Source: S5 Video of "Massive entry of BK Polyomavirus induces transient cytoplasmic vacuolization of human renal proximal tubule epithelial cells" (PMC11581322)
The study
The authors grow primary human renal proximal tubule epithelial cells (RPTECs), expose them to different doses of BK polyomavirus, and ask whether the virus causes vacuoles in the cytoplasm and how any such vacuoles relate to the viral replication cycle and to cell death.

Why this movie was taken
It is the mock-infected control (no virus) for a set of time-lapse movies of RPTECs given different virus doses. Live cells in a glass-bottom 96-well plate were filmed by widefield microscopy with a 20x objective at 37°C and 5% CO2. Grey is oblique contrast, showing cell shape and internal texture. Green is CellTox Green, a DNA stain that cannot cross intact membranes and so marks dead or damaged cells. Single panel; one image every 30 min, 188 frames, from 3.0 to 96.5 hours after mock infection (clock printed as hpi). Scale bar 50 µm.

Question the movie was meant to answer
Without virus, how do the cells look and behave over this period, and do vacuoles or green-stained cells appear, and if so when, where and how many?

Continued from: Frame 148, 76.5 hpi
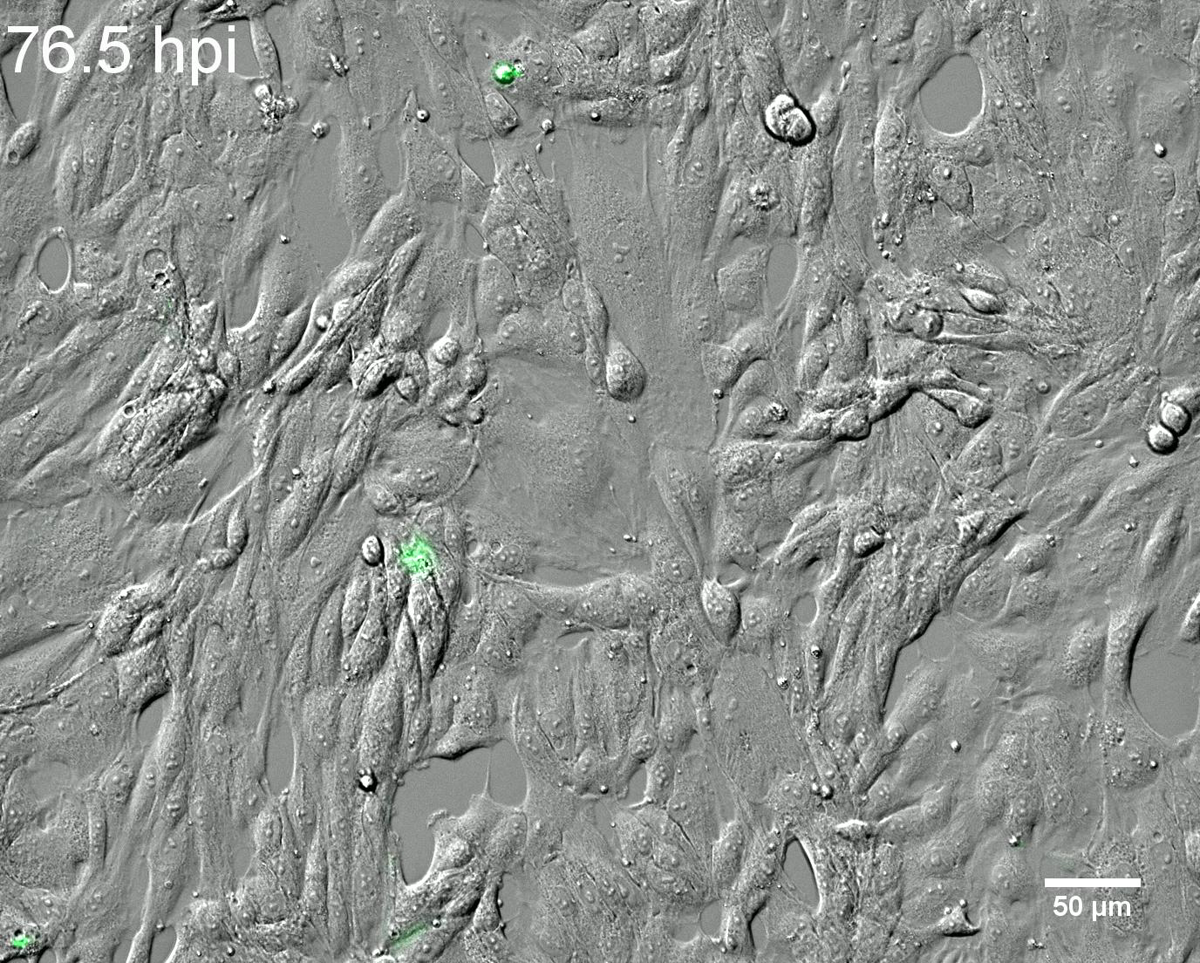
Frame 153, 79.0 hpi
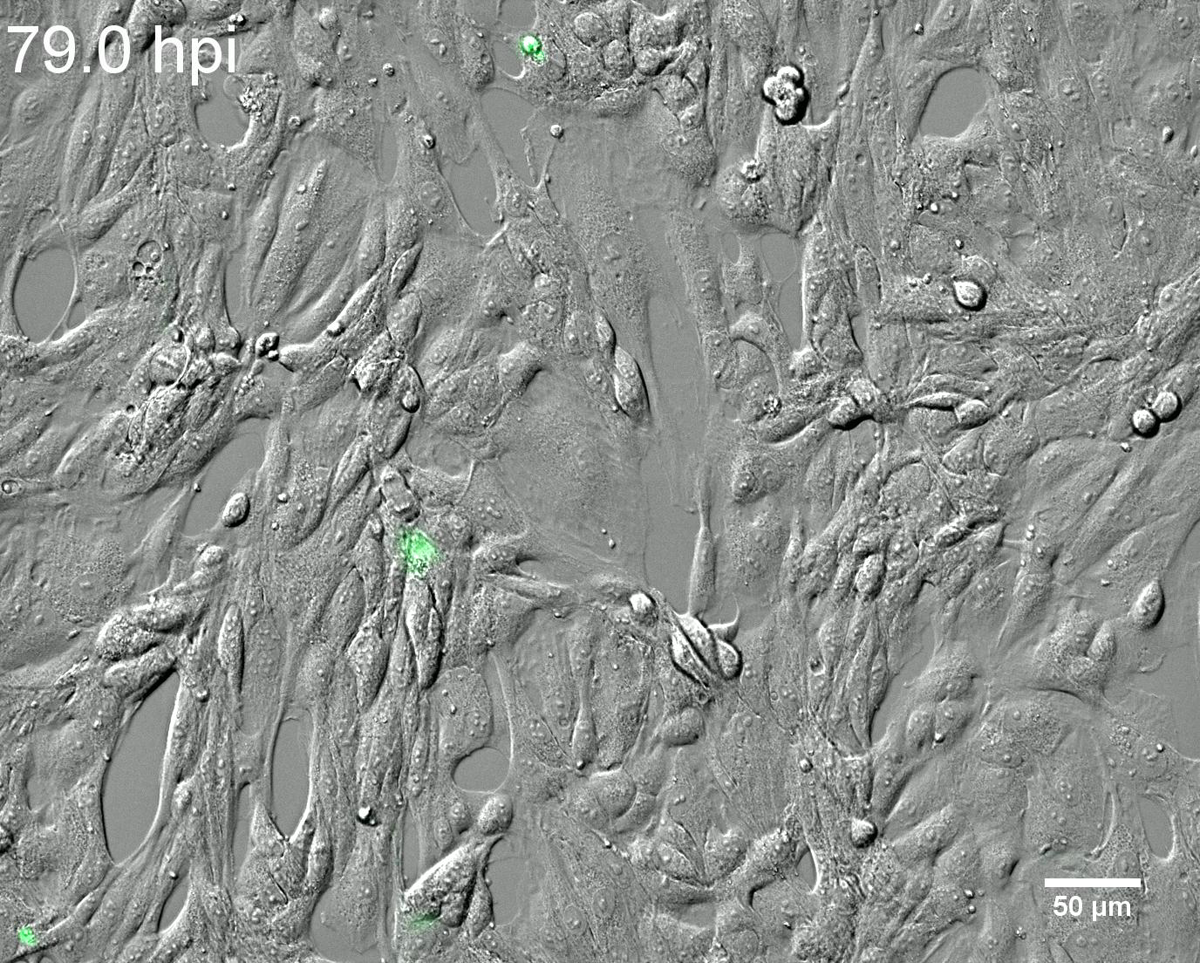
The virus-free cells keep trading one tear for another. Margins crawling inward shrink the lower-centre gap to about 25 µm, whereas the right-edge opening stays about 60 µm long and only begins to narrow by 79 h; its border cell draws up by 77.5 h and flattens again by 79 h without dye. Meanwhile two long slits open between the lower-left bundles, and a strip right of centre thins and opens. At that strip's lower end, stretched cells gather into a compact, spiky cluster by 77.5 h, within 30 min, probably contractile recoil after adhesion failed. The far-left oval widens to nearly 50 µm, confirming a hole.

No new CellTox Green site appears; the left remnant is down to faint specks. The upper-right clump of drawn-together cells shows about four lobes and still excludes dye, so it is more likely rounded, cohering cells than one apoptotic body. A small knotted body appears at left by 78.5 h, unstained, perhaps early apoptosis.

Where the ring above the left remnant lay, several round compartments up to roughly 8 µm now cluster, favouring vacuoles, though engulfed bodies are possible. Vacuolation remains local.

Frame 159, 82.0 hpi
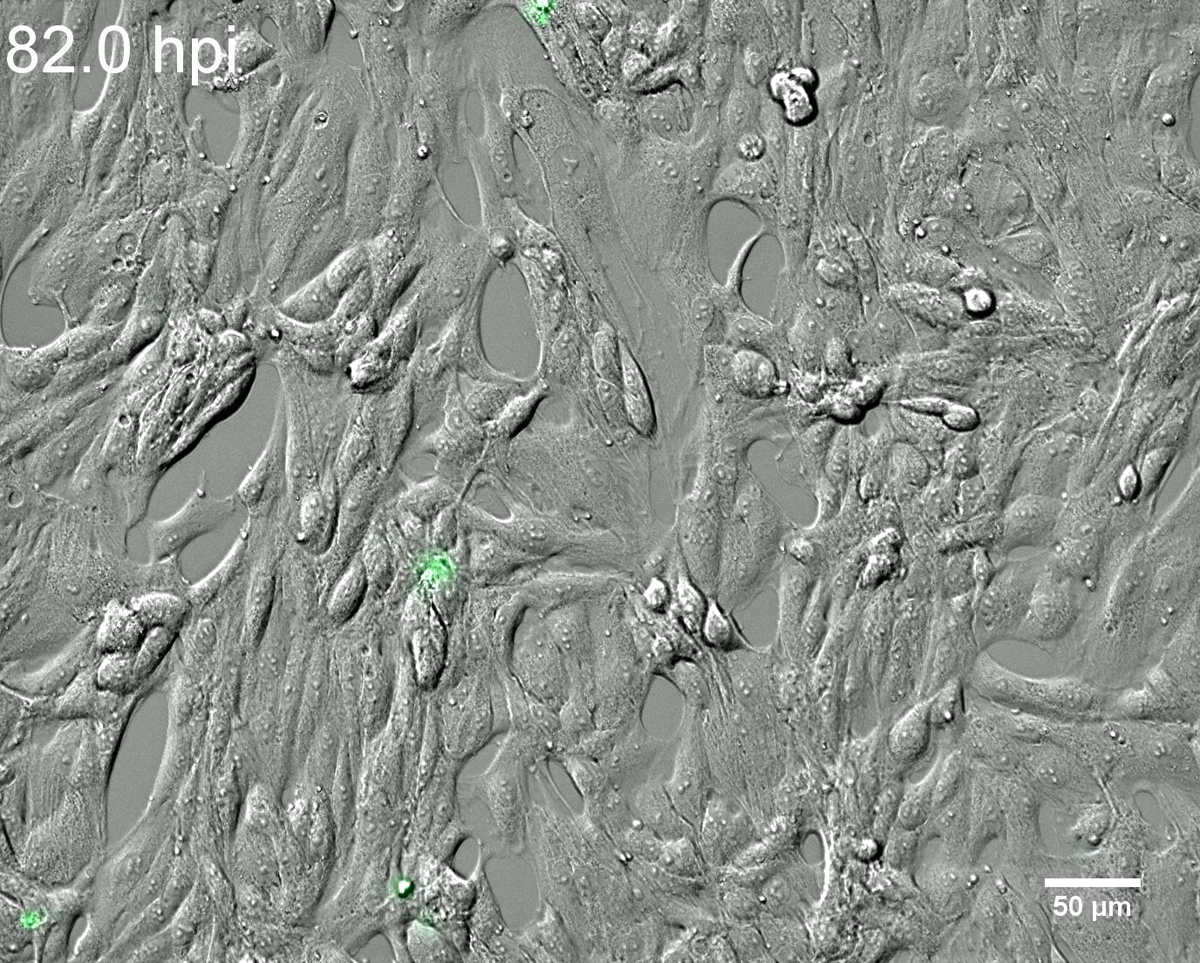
The virus-free sheet is gathering into thicker cords as contraction and spreading continue to compete. At lower right, cells draw into a curved cord by 80.5 h and a gap opens along its upper side, while another tear widens right of centre. At left, cells bunch into a compact, smooth-edged mass as the neighbouring gap grows, probably because tension exceeds adhesion to the substrate. The fastest cycle is near the top, where an opening about 60 µm long appears between 79.5 and 80 h and is covered by 81.5 h, too fast for division to explain. Elsewhere, spreading cells close the lower-centre, right-edge and upper-right openings and one lower-left slit.

A seventh local death is ordered: a refractile body at lower centre excludes CellTox Green at 79 h and stains by 79.5 h, fitting late membrane failure. A faint trace at lower right is too weak to call. The upper-right lobed clump still excludes dye. A round pair at the right edge elongates unstained, probably respreading daughters.

Some round compartments remain at left, but vacuolation is still local.

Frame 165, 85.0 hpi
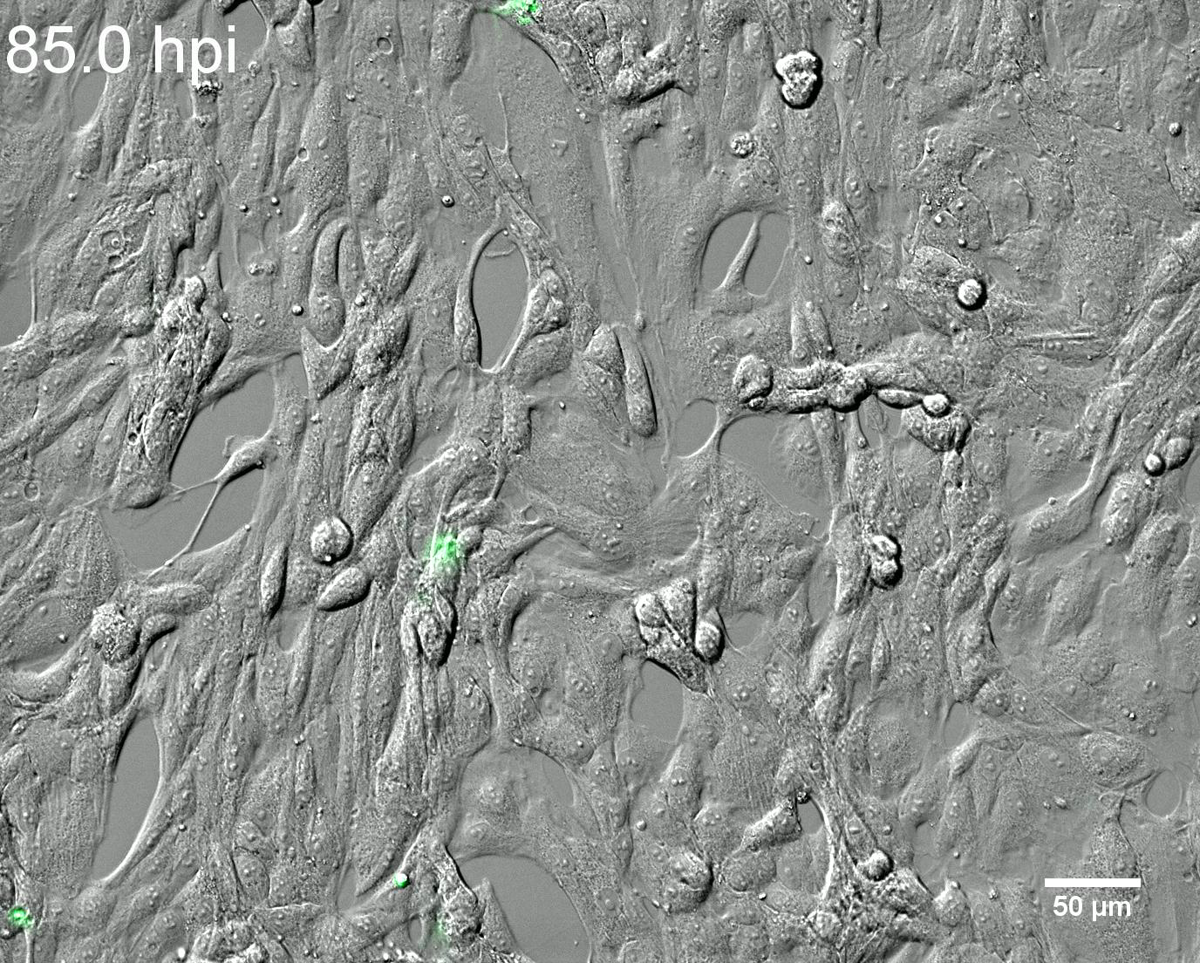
The virus-free cells keep gathering into compact clumps and cords, but this is reversible. The spiky cluster below centre draws into a tight, smoother-edged clump by 83.5 h, and the right-of-centre cord shortens into a rod while the gap beneath it enlarges until about 83 h, then shrinks. This probably reflects cell–cell cohesion and contraction exceeding adhesion to the dish. At lower right, by contrast, the curved cord flattens and its gap is covered by about 83.5 h. In the left gap, a cell pulled off its neighbours becomes spindle-shaped, then star-shaped on thin strands, without sealing the opening; another gap widens at lower centre.

No new clear CellTox Green site appears, so compaction does not detectably breach membranes. The central corpse is drawn out along its bundle. The seventh death's signal collapses between 83.5 and 84 h into a small, much brighter point, so the exposed DNA is condensing or being repackaged rather than simply dispersing. The upper-right lobed clump and a newly compacted body right of centre still exclude dye. A cell near the central corpse rounds up smoothly by 85 h, either entering mitosis or losing adhesion. Vacuolation remains local.

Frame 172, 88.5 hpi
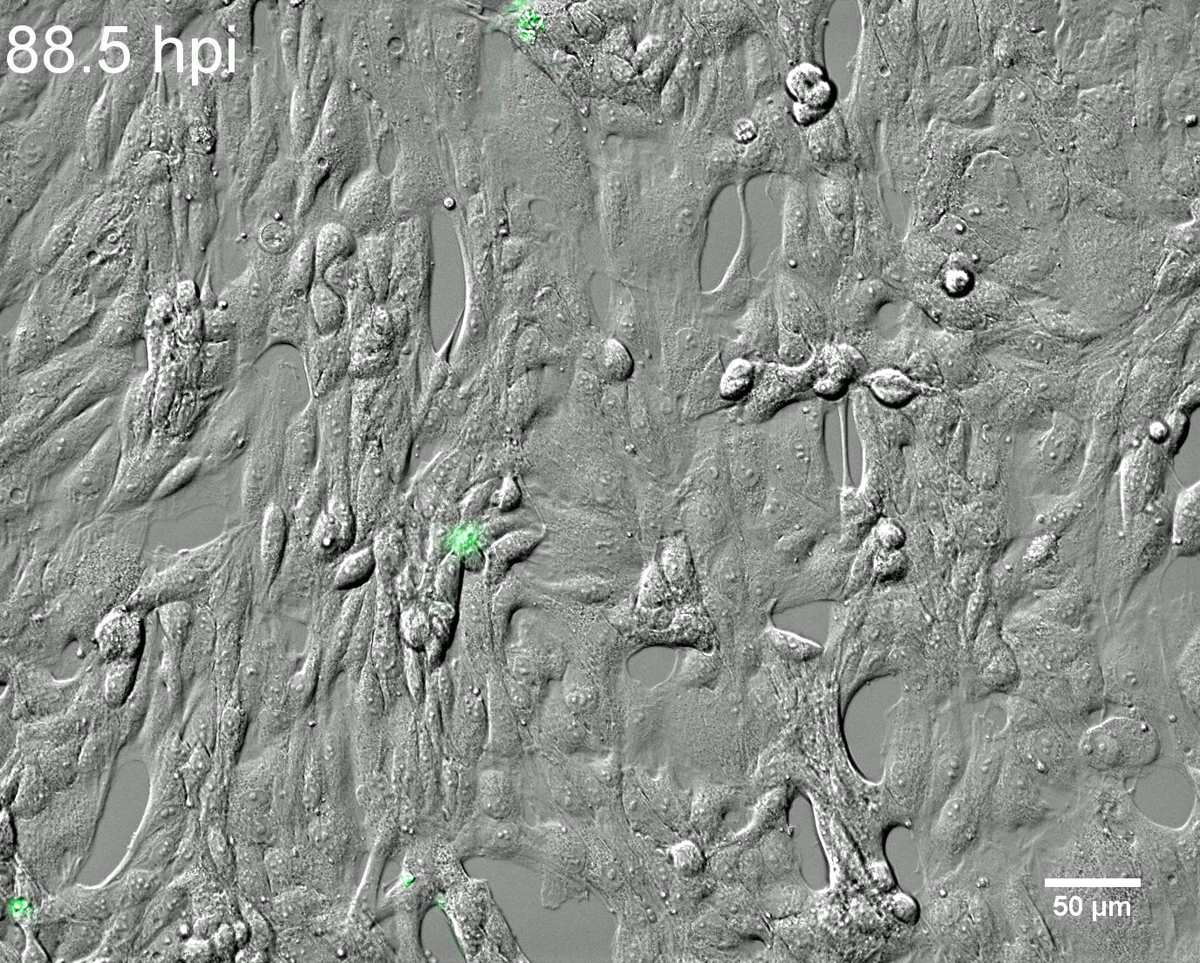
The virus-free sheet tears again at lower right while old wounds close. Between 87 and 87.5 h an opening roughly 40 to 50 µm long appears beside the cord, and the cells between cord and clump retract into rounded shapes on short bridges. By 88 to 88.5 h they have respread over part of that area, but the main hole stays open. This speed suggests elastic recoil when adhesion fails, followed by slower crawling. The lower-centre gap stays the largest, about 80 µm long. Spreading cells cover most of the left gap and the opening beneath the rod-shaped cord, though a strand-crossed slit forms next to it.

The clump below centre flattens into a triangle by about 87 h, so its compaction was reversible. The cell that rounded up near the central corpse elongates by 88.5 h without dye or a clear division, favouring temporary loss of adhesion over mitosis.

No clear new CellTox Green death appears; the central corpse leaves a fainter fragment behind by 85.5 h while its main body stays bright. The refractile bodies on the right still exclude dye. A granule-filled ring, about 17 µm across, at upper left could be a vacuole or an engulfed body; widespread vacuolation remains absent.

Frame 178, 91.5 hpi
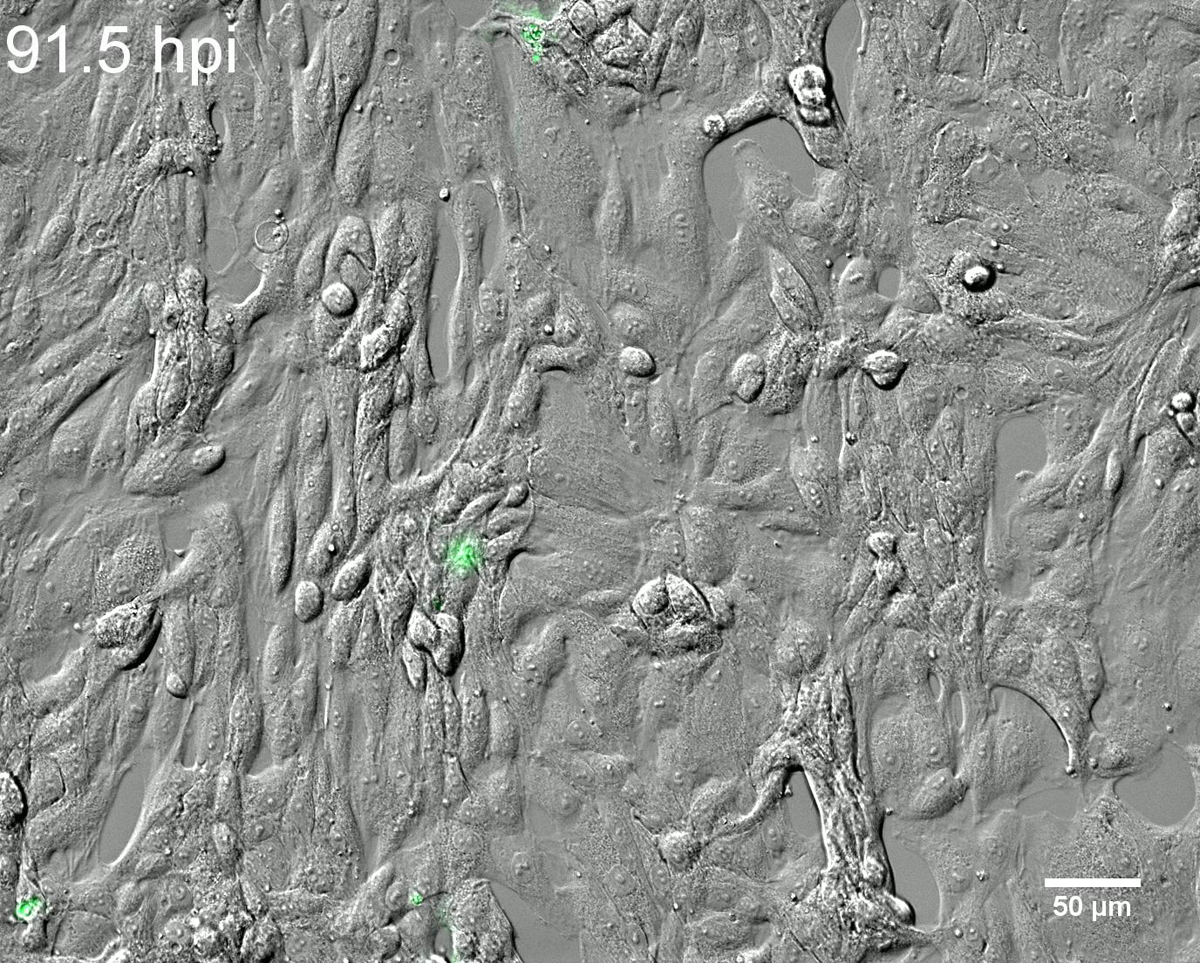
The virus-free cells keep failing and repairing their sheet, with whole cells losing and regaining adhesion within an hour or two. At lower right, a broad, flat cell draws up by 89 h, is round by 89.5 h and has flattened again by 91.5 h, dye-excluding throughout; no division is clear. A gap opens beside it, and another opens farther up between 89.5 and 90 h as a cell end recoils into a spiky knob, then lengthens along the right-hand cord.

The upper opening loses its top margin to a contracting cord by 90 h. Cells below it retract into lobed, refractile shapes at 90.5 h but respread by 91 h, so brief blebbing-like rounding need not mean death. The rod-shaped cord flattens as its slit closes, and the 88.5 h tear is largely covered by 90 h. The central triangle instead compacts into a lobed mound.

No new CellTox Green site appears, and the upper-right lobed body remains unstained. The upper-left ring looks emptier, but widespread vacuolation is absent.

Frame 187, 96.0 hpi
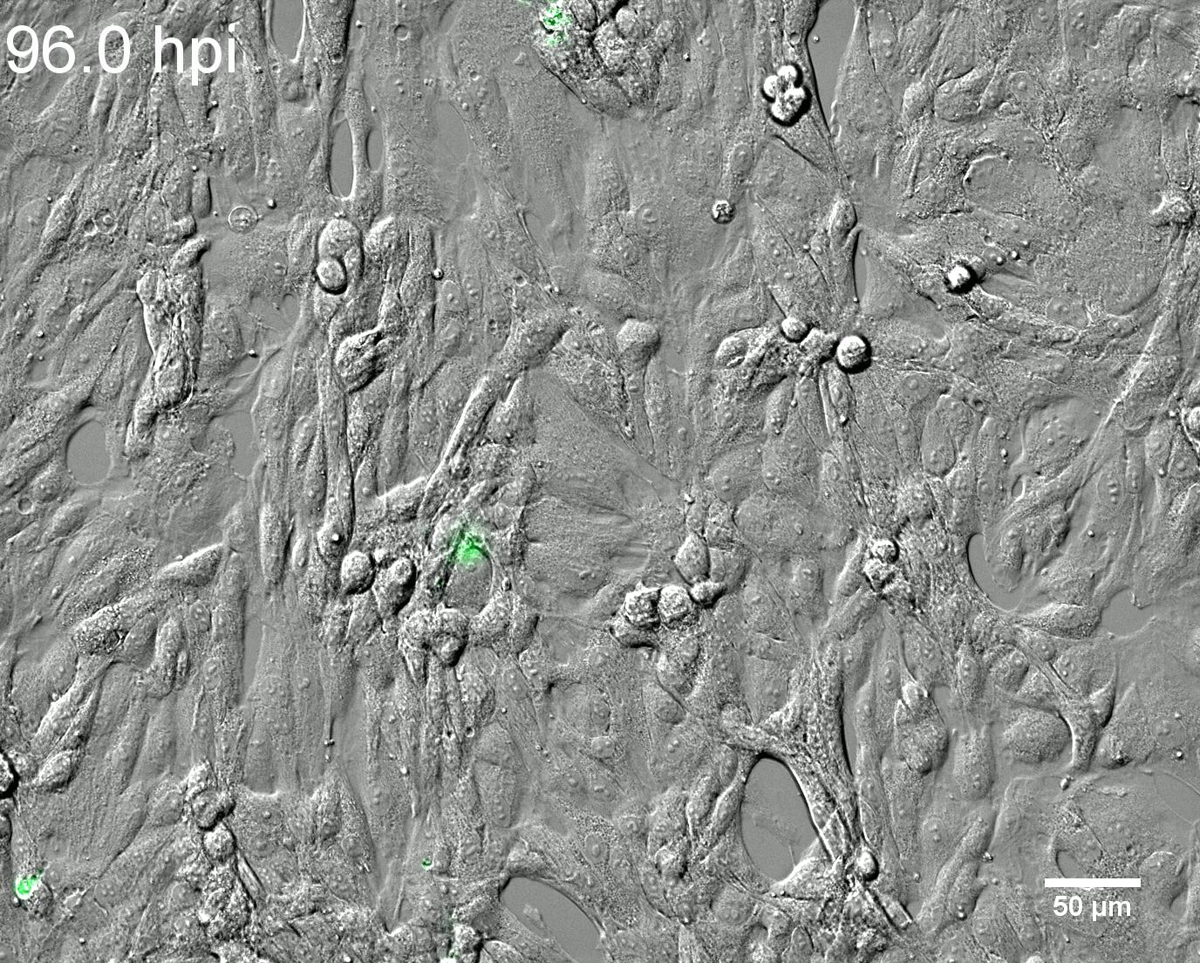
The virus-free cells are still exchanging tears for repairs at four days, so the sheet stays viable and motile without becoming stable. Spreading margins seal the upper opening by 93 h, and the gap that widens just below it by 92 to 93 h narrows to a slit by 95 h. Meanwhile contraction opens holes at left by 94 h and enlarges the one beside the lower-right cord to about 70 µm, even as cells cover the cord's other side.

The central lobed mound loosens into a row of distinct rounded cells by 94.5 h, all dye-excluding, so it was a cohesive clump rather than one dying body. Right of centre, a cell draws into a refractile, two-part shape at 94 h and flattens by 95 h, either brief retraction or daughters respreading.

No new CellTox Green site appears. The upper-right lobed clump is still unstained about 20 h after its cells drew together, so it is probably cohering live cells too, although unlike the central mound it has not loosened. The upper-left ring shrinks and again holds granules; widespread vacuolation remains absent.

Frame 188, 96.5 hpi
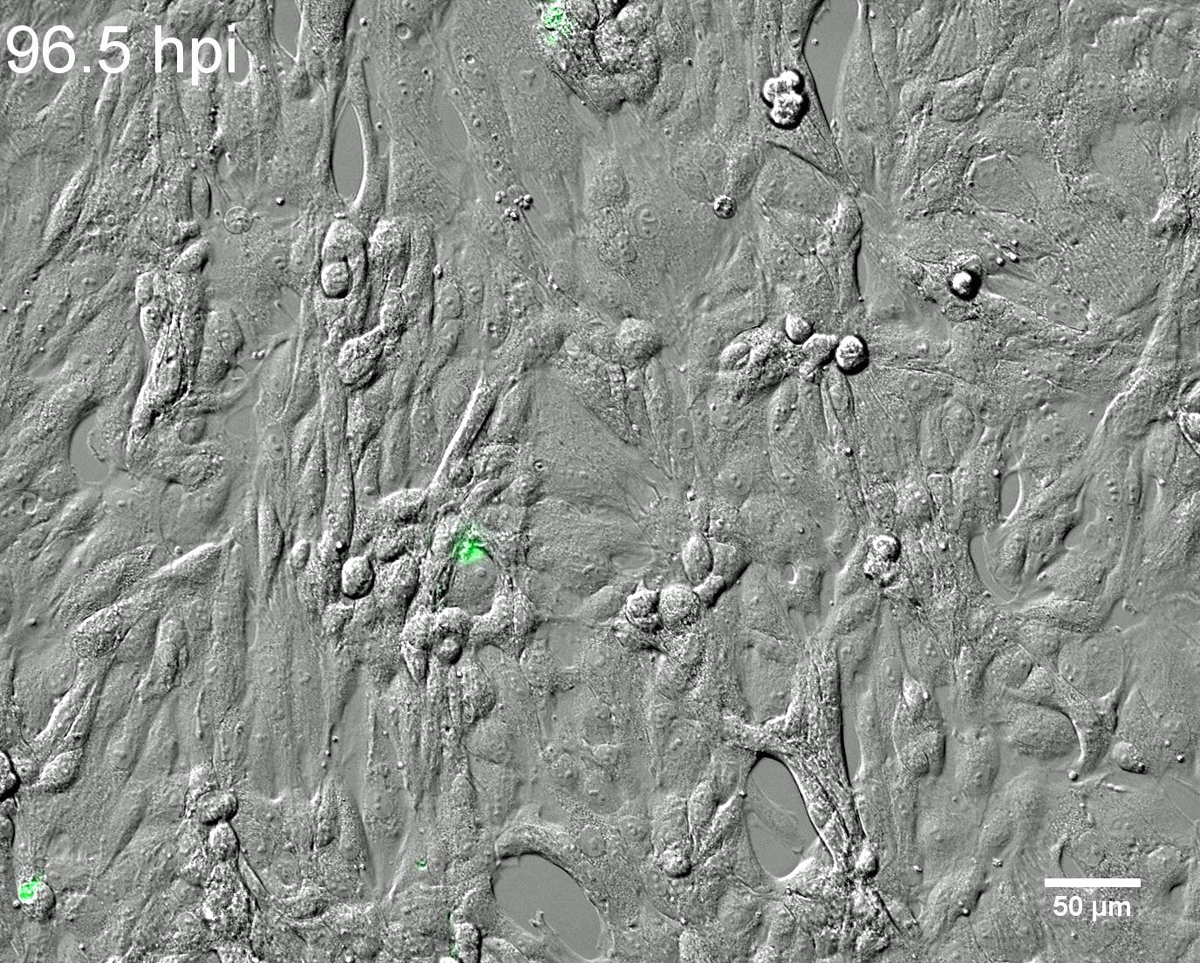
The virus-free cells end the recording still repairing and tearing their sheet. In the last half hour, spreading margins cover much of the right-hand opening, leaving a narrow crescent with a small new gap above it, and narrow the hole at far left. Meanwhile the slit at upper left and the hole at the lower edge widen, probably as the bordering cells contract. Beside the central corpse, one of two rounded, dye-excluding cells flattens while its neighbour stays smooth and round, again showing that rounding can be reversible.

No new CellTox Green site appears; the established remnants persist and the refractile bodies on the right remain unstained. A group of small, unstained beads near the top centre could be apoptotic fragments or drifting debris.

Over four days without virus, these cells therefore show sporadic, local deaths, seven of them ordered here, and occasional vacuoles, but neither widespread vacuolation nor a wave of membrane failure. Tearing and rounding are culture background, not evidence of infection.

